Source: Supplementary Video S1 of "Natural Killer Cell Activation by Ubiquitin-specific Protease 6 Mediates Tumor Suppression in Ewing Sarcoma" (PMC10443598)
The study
The authors express the deubiquitinating enzyme USP6 in human Ewing sarcoma cell lines from a doxycycline (dox)-inducible construct, and test whether this changes how natural killer (NK) cells behave towards the tumour cells, in culture and in xenografted mice.

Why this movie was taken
It is the live-imaging companion to flow cytometry cytotoxicity assays with the immortalised human NK line NK-92. USP6/RD-ES Ewing sarcoma cells (GFP, green) were treated overnight with or without dox, then cocultured with NK-92 (unlabelled, gray in bright field) at 1:1, at 37°C. Left panel: no dox. Right panel: with dox (USP6 induced). Each panel merges bright field and GFP; the two dishes were imaged simultaneously through image-splitting optics. Images were taken every 10 s for 1.5 h. A clock is printed in each panel, but it reads 01:30:00 in both the first and last frames supplied, so the start of the file is unsure. No scale bar is seen in these frames.

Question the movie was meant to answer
What happens to the GFP-positive tumour cells during coculture with NK-92, and does it differ between the panels?

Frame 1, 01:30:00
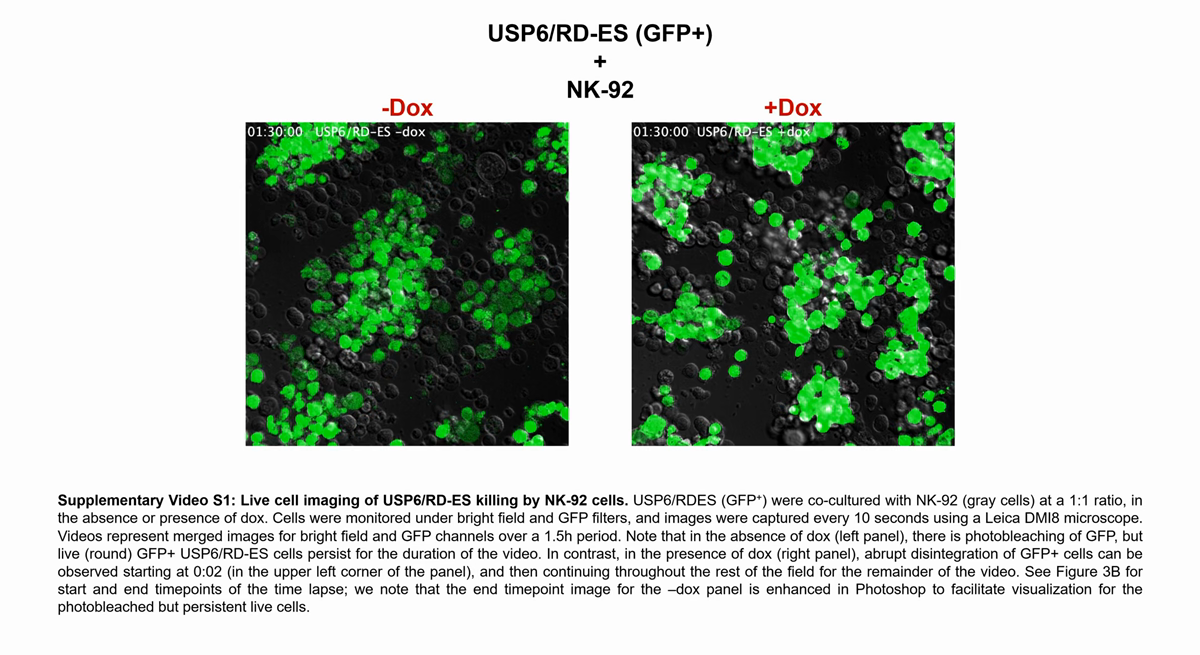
Two cell populations share each dish: RD-ES Ewing sarcoma cells, which carry GFP, and unlabelled NK-92 effectors. An NK cell must find a target, form a synapse and weigh activating against inhibitory signals. In other work, NK-92, which lacks most inhibitory KIRs, then releases perforin and granzymes; perforin opens the target membrane and granzymes trigger apoptosis. If the GFP is freely soluble, retained signal reports a largely intact membrane. Abrupt loss from one cell would suggest lysis, whereas gradual dimming across the field would fit photobleaching.

Dox switches on USP6, a deubiquitinase that can stabilise signalling proteins and surface receptors. The experiment asks whether this makes tumour cells easier to recognise or kill; USP6 probably acts through tumour-cell ligands or inflammatory signalling, which this movie cannot show.

Most tumour cells now retain GFP in both dishes, in cohesive clusters with scattered rounded singles. Unlabelled cells, presumably mostly NK-92, surround and touch many clusters, so contact is already possible with or without USP6. The +dox field has some small GFP-positive fragments and faint cells, perhaps early or pre-existing death, while -dox cells vary in brightness. Because the clock already reads 01:30:00, I cannot call this a pre-attack baseline.

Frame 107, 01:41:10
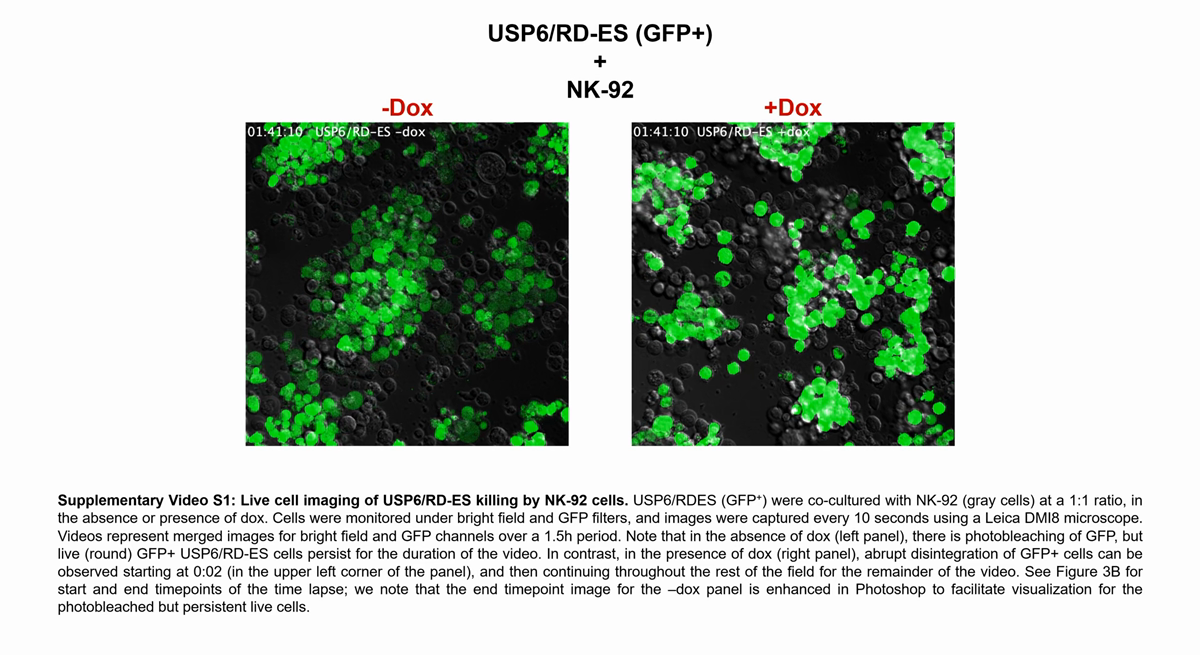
In the +dox dish, USP6-expressing tumour cells show a small, patchy loss of integrity. The top cluster opens first: from about 01:35 its left lobe shrinks and unlabelled cells or debris show through, until about a quarter of its GFP-positive area is gone. Cells contracting or shifting could account for part of this. The upper-left cluster keeps its area, but its smooth mass separates into distinct, partly mottled bodies. One single cell beside the bottom cluster and another beside the top cluster break into speckles, and GFP-positive fragments gather at the right-hand cluster. Local loss while neighbours keep their signal fits lysis or apoptotic fragmentation, perhaps driven by perforin and granzymes from adjacent NK-92. I cannot follow a synapse or a hit here, so death already under way is possible. Most +dox tumour cells remain intact.

In the -dox dish, GFP dims gradually through the central and right-hand clusters, but the tumour cells stay round and in place. That favours photobleaching over lysis; near-saturated GFP in +dox could hide similar bleaching.

The clock advances steadily from 01:30:00, so that frame does serve as the baseline for this sequence, though not necessarily from before attack began.

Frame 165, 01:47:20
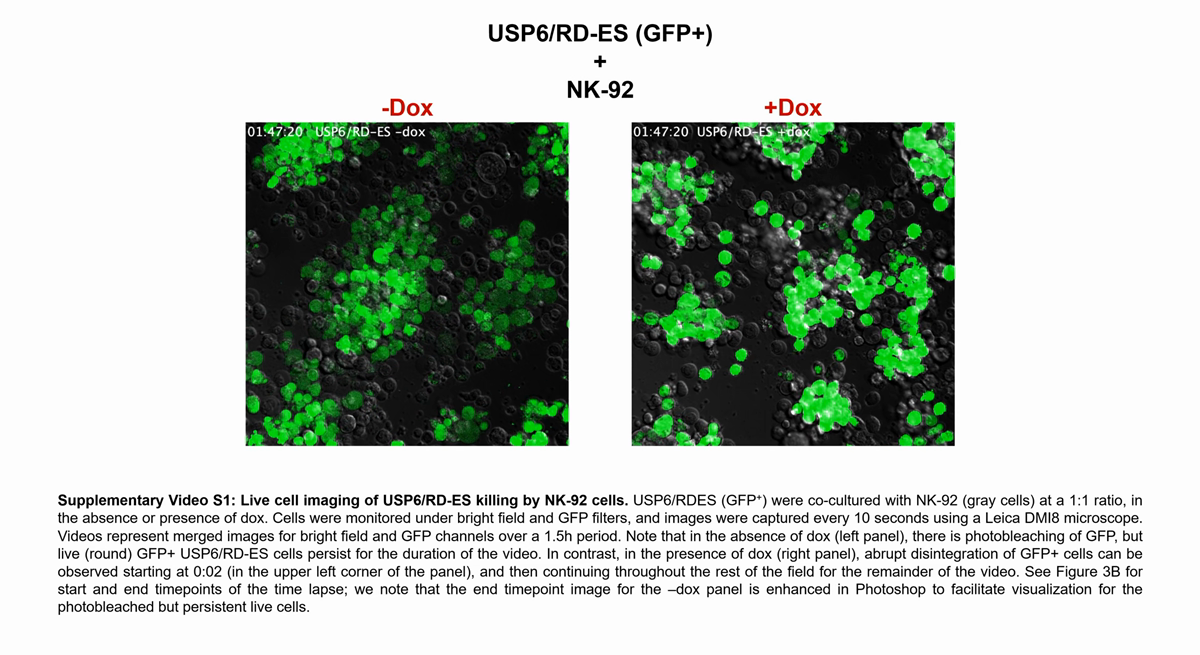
In the +dox dish, the USP6-expressing tumour cells continue to lose integrity slowly and in patches. The top cluster keeps opening and has now lost about a third of its GFP-positive area since the start, and the upper-left cluster thins as more unlabelled cells or debris show between its GFP-positive cells. The bottom and left-hand clusters hold most of their signal. Small GFP-positive bodies persist beside the right-hand cluster, as expected if dying cells break into membrane-bound pieces that trap GFP instead of spilling it. That fits granzyme- or caspase-driven apoptosis better than immediate lysis, though I cannot see which NK-92 cell, if any, delivered a hit. Uneven loss between clusters could reflect when each target was engaged, but cells shifting out of focus could contribute.

In the -dox dish, tumour cells in the central and right-hand clusters dim a little further yet remain round and in place beside unlabelled cells. This strengthens the photobleaching reading: contact alone has not produced obvious break-up here. The difference between dishes is still modest.

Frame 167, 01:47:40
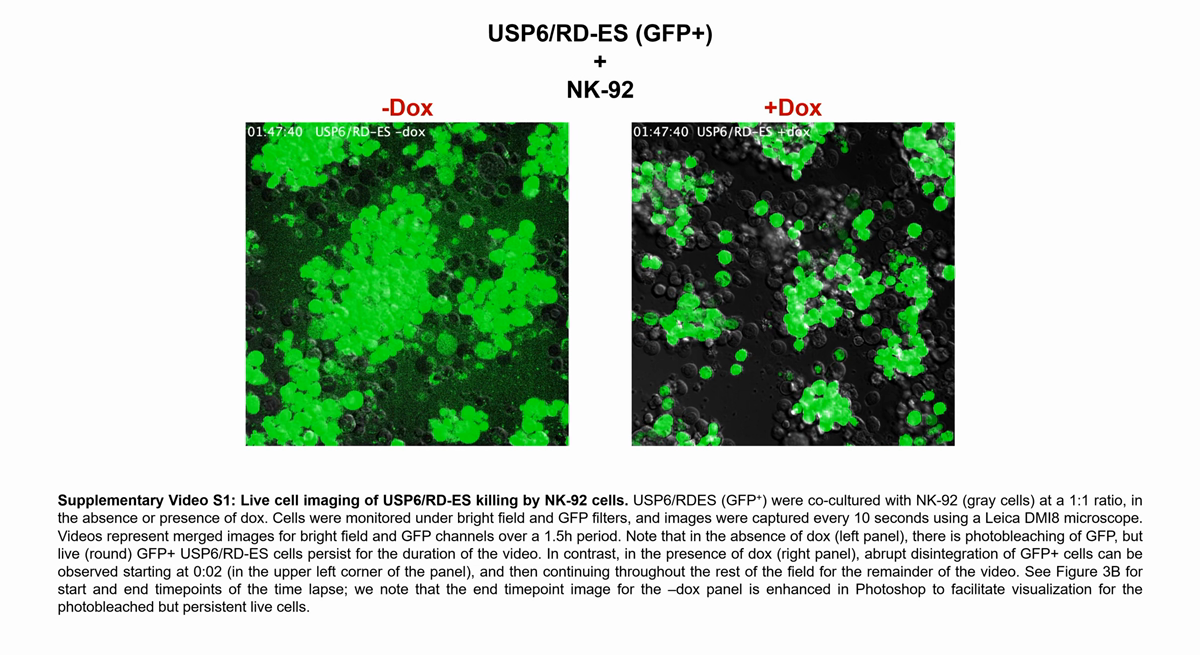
The -dox tumour cells did not make new GFP here: transcription, translation and chromophore maturation cannot brighten every cluster within 20 s. Even the cell-free background rises and turns grainy while cells stay in place, so exposure or display gain must have changed in this dish alone.

The boost is still informative. Tumour cells that had faded in the central and right-hand clusters now show as GFP-filled, mostly rounded bodies, so they retained some GFP and had not emptied through a ruptured membrane. This supports bleaching over lysis, although saturation now hides partial leakage, and retained GFP does not exclude early apoptosis. Weak, ragged GFP also appears among the unlabelled cells, probably debris or damaged tumour cells previously too dim to see; my earlier impression of no obvious break-up without USP6 was therefore too strong.

The +dox tumour cells show no clear change. Brightness can no longer be compared between dishes, only shape and persistence.

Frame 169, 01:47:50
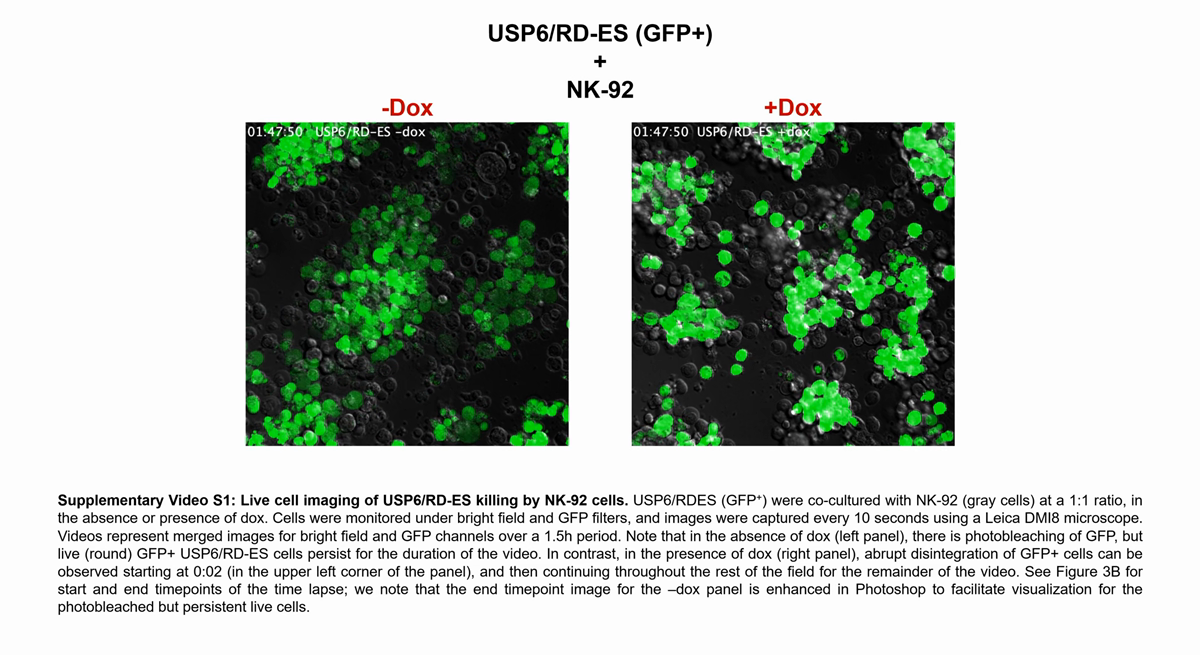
The tumour cells in the -dox dish did not suddenly lose GFP. Dozens of separate cells would not lyse together within 10 s, and here clusters and background darken at once, back to the level before the boost, while the cells keep their positions and outlines. The boost was therefore a one-image change of gain or display, not a response of the cells.

Without saturation, GFP differs strongly between neighbouring tumour cells: some in the central cluster stay bright, while many at its edges and in the right-hand cluster are dim and mottled. Bleaching of unequally expressing or stacked cells could give this, but partial leakage or early death in some cells is possible. A swollen, granular cell near the top shows little GFP even when boosted; it may be a dying tumour cell that emptied, or an unlabelled NK-92 cell.

The USP6-expressing cells show no clear change.

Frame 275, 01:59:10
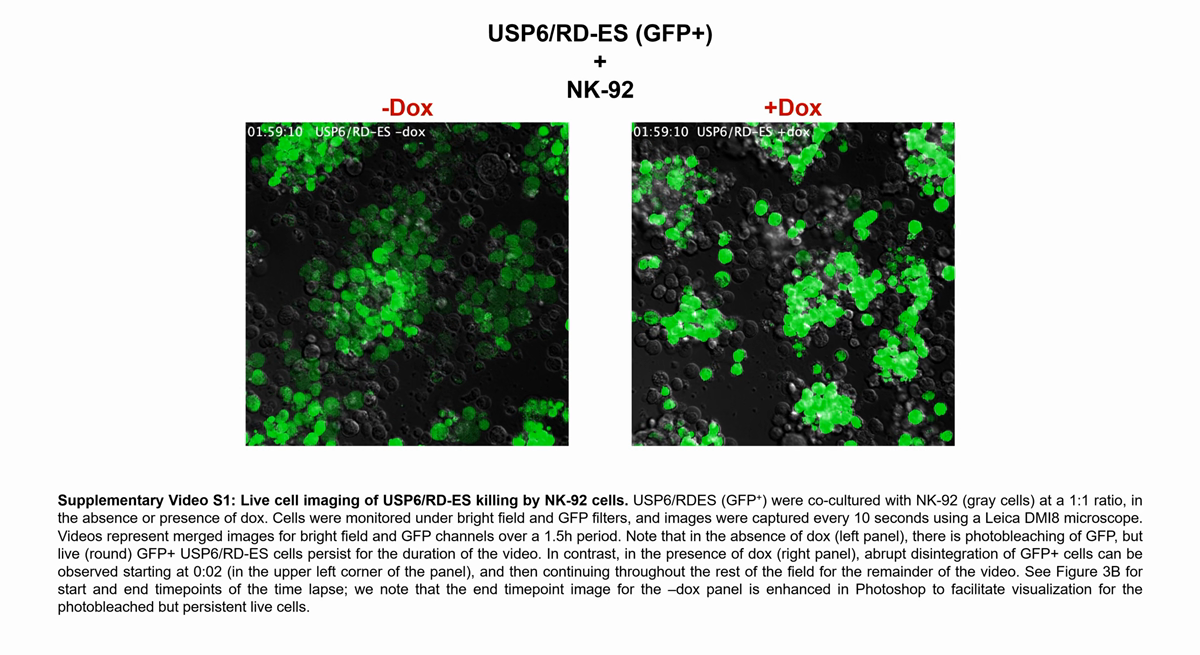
The USP6-expressing tumour cells in the upper-left cluster are now dying in numbers, one after another over these 11 minutes. Bright rounded cells give way to dim, mottled GFP and small bright bodies, while pale granular material stays where the cells were, so focus drift or uniform bleaching is unlikely. The clearest single death is in the lower-left corner: a large cell, filled with GFP at about 01:57, is an empty granular ghost two minutes later. That abrupt loss fits rupture of the membrane, so GFP spills out rather than being trapped. Other cells break up instead: the uppermost of three isolated cells left of centre blebs into speckles, as does the tip of the top cluster, and fragments loosen along the top of the right-hand cluster. Both outcomes can follow perforin and granzyme delivery. Staggered loss would suit NK-92 cells engaging targets at different times, but I still cannot resolve a synapse. The bottom and left-hand clusters stay largely intact.

The -dox tumour cells dim slightly but remain mostly round and in place. The lower-left flank of the central cluster turns mottled, perhaps damage, but no cluster breaks up as in +dox, so the dishes now differ in cell integrity as well as brightness.

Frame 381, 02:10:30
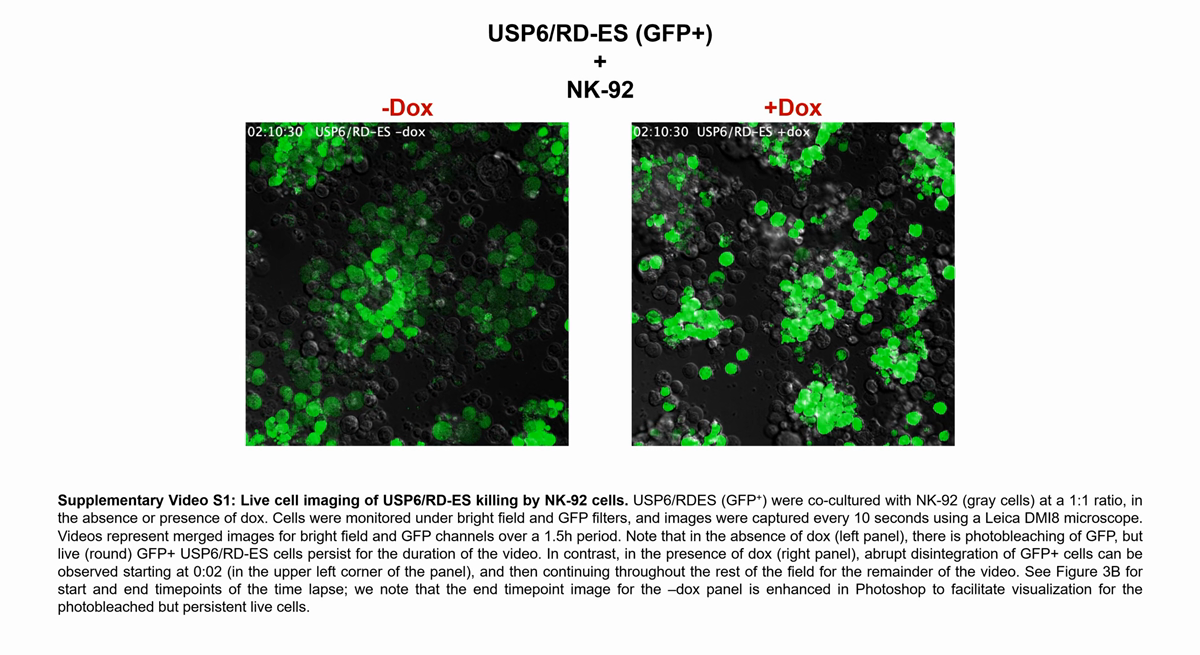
Death among the USP6-expressing tumour cells spreads further. The upper-left cluster thins to scattered GFP-positive bodies over pale remains, with about half of its GFP-positive area gone. The large cluster right of centre now opens up, with gaps, exposed granular material and small GFP-positive bodies where cells had been packed together, suggesting that some cells are fragmenting and losing adhesion; its total GFP-positive area has not yet fallen. The inner edge of the upper-right corner cluster also starts to fragment. The left-hand and bottom clusters still hold.

One isolated round cell left of centre is informative: it fades over several minutes to a faint, uneven remnant while keeping its place, and the bright cell beside it does not. Bleaching should not single out one cell, so this fits GFP escaping through a permeabilised membrane, either directly through perforin damage or late in apoptosis.

The -dox tumour cells dim slightly but mostly stay round. A small GFP-poor pocket deepens inside the central cluster, so a few cells may be lost or displaced there, but there is no comparable break-up. This supports USP6-associated vulnerability, but without +dox tumour cells cultured alone, the movie cannot prove that NK-92 causes each death.

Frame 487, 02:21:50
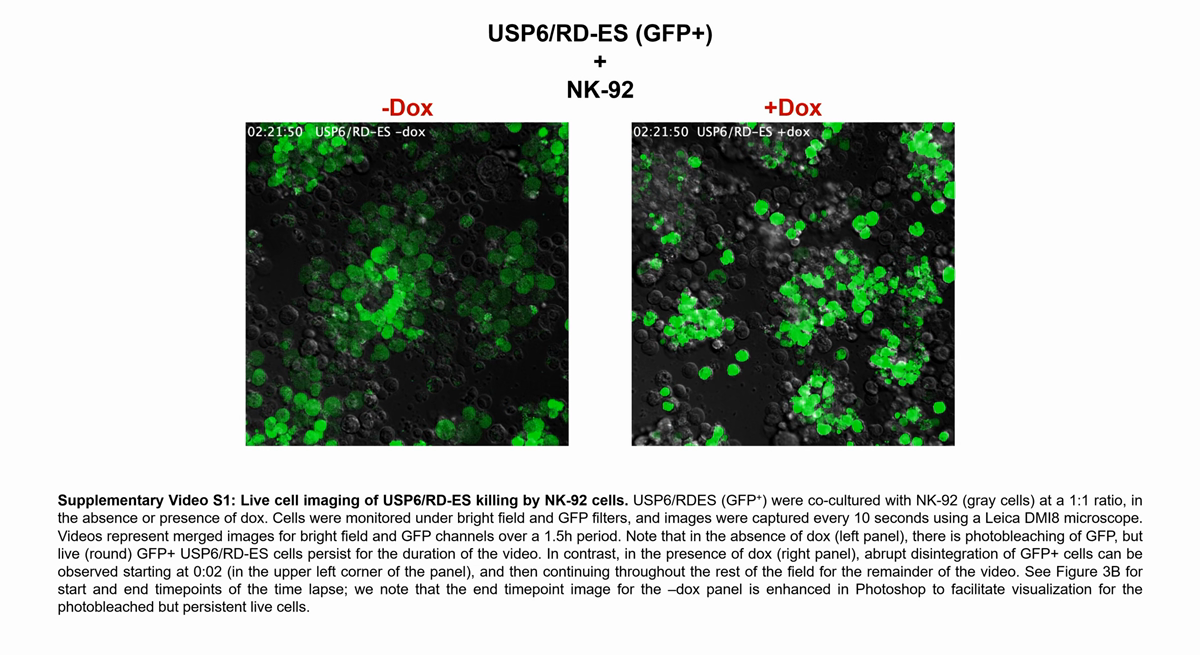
USP6-expressing tumour cells that had seemed spared are now dying too. The bottom cluster, compact at the start, loosens over the first several minutes and then opens, leaving granular remains between separate GFP-positive cells. The right-hand cluster loses about a quarter of its GFP-positive area as its lower strand breaks into speckles, the top cluster breaks further into smaller bodies, and the upper-left one has lost most of its GFP. Earlier survival of the bottom cluster was therefore delay rather than lasting resistance. NK-92 cells reaching targets at different times, or killing serially, would produce this spread, as would tumour cells passing a death threshold at different times.

Two modes of loss coexist. The isolated remnant left of centre fades further while its bright neighbour persists, as expected if soluble GFP keeps leaking out; a pair of GFP-filled bodies inside one large pale outline above the left-hand cluster also begins to empty. In the clusters, compact bodies stay bright, which fits apoptotic fragments with membranes still sealed. The left-hand cluster becomes less compact but keeps most of its GFP.

The -dox tumour cells only dim slightly and remain round, so the difference in integrity widens.

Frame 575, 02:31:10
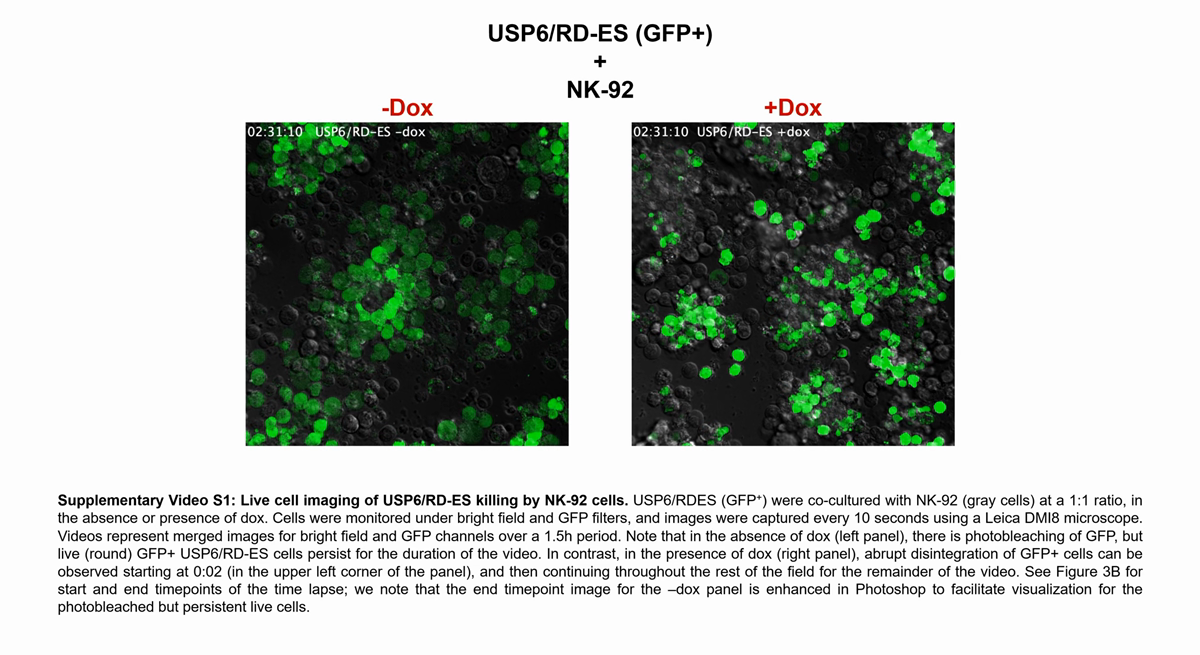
The USP6-expressing tumour cells keep dying, and the loss now reaches deeper into the clusters. The large cluster right of centre loses its solid lower-left lobe over a few minutes, and mottled GFP and small bodies remain over granular material. The lower-right and bottom clusters also open into fragments. The left-hand cluster loosens but keeps many GFP-filled cells. Granular remains lie where the cells were, so these cells probably died in place rather than moving away.

One death is unusually legible: above the left-hand cluster, the pair of GFP-filled bodies inside a single outline drains to faint patches while the outline persists as a large, pale, granular ghost. Its GFP empties without the body falling apart, which fits lysis, or secondary necrosis following apoptosis.

Three rounded tumour cells in the open space below the left-hand cluster keep their GFP and shape. They share the same dox and light, which argues against uniform USP6 toxicity or phototoxicity. Fewer NK-92 encounters could explain their survival, although three cells are too few to show this.

The -dox tumour cells remain mostly round and GFP-positive, with no comparable break-up.

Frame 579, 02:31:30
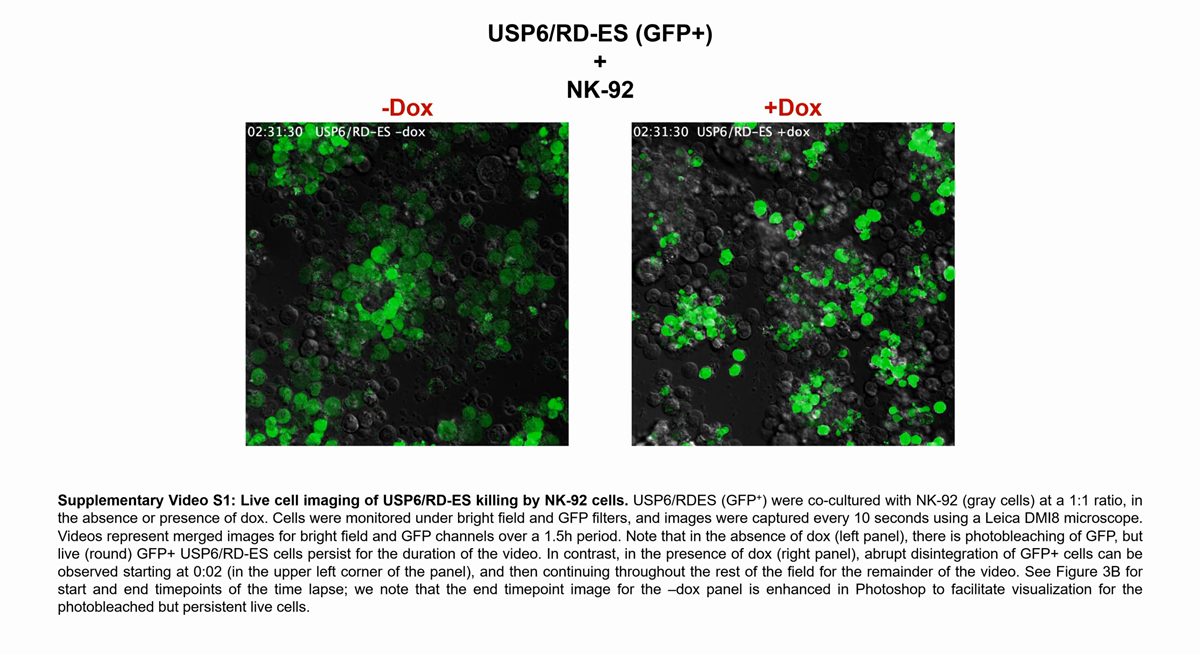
Neither tumour population visibly changes over these 20 seconds. In the +dox dish, the loosened clusters, their granular remains and the three GFP-filled round cells below the left-hand cluster all keep their form. Cluster loss has taken minutes to build up, so a quiet 20 seconds does not mean that killing has stopped. In other work, granzyme B can start apoptosis within minutes of delivery (PMC8984481), so single hits would be too brief and too spread out to show in every short interval.

The -dox tumour cells stay mostly round and GFP-positive. Their GFP dips by about a sixth across the whole dish in one image and recovers in the next, which neither bleaching nor leakage can do, so this is an imaging fluctuation. It is separate from the steady decline, which has removed about 40% of their displayed GFP since the start and fits bleaching. A few speckled cells among them could be dying, suggesting that death without USP6 is low rather than absent.

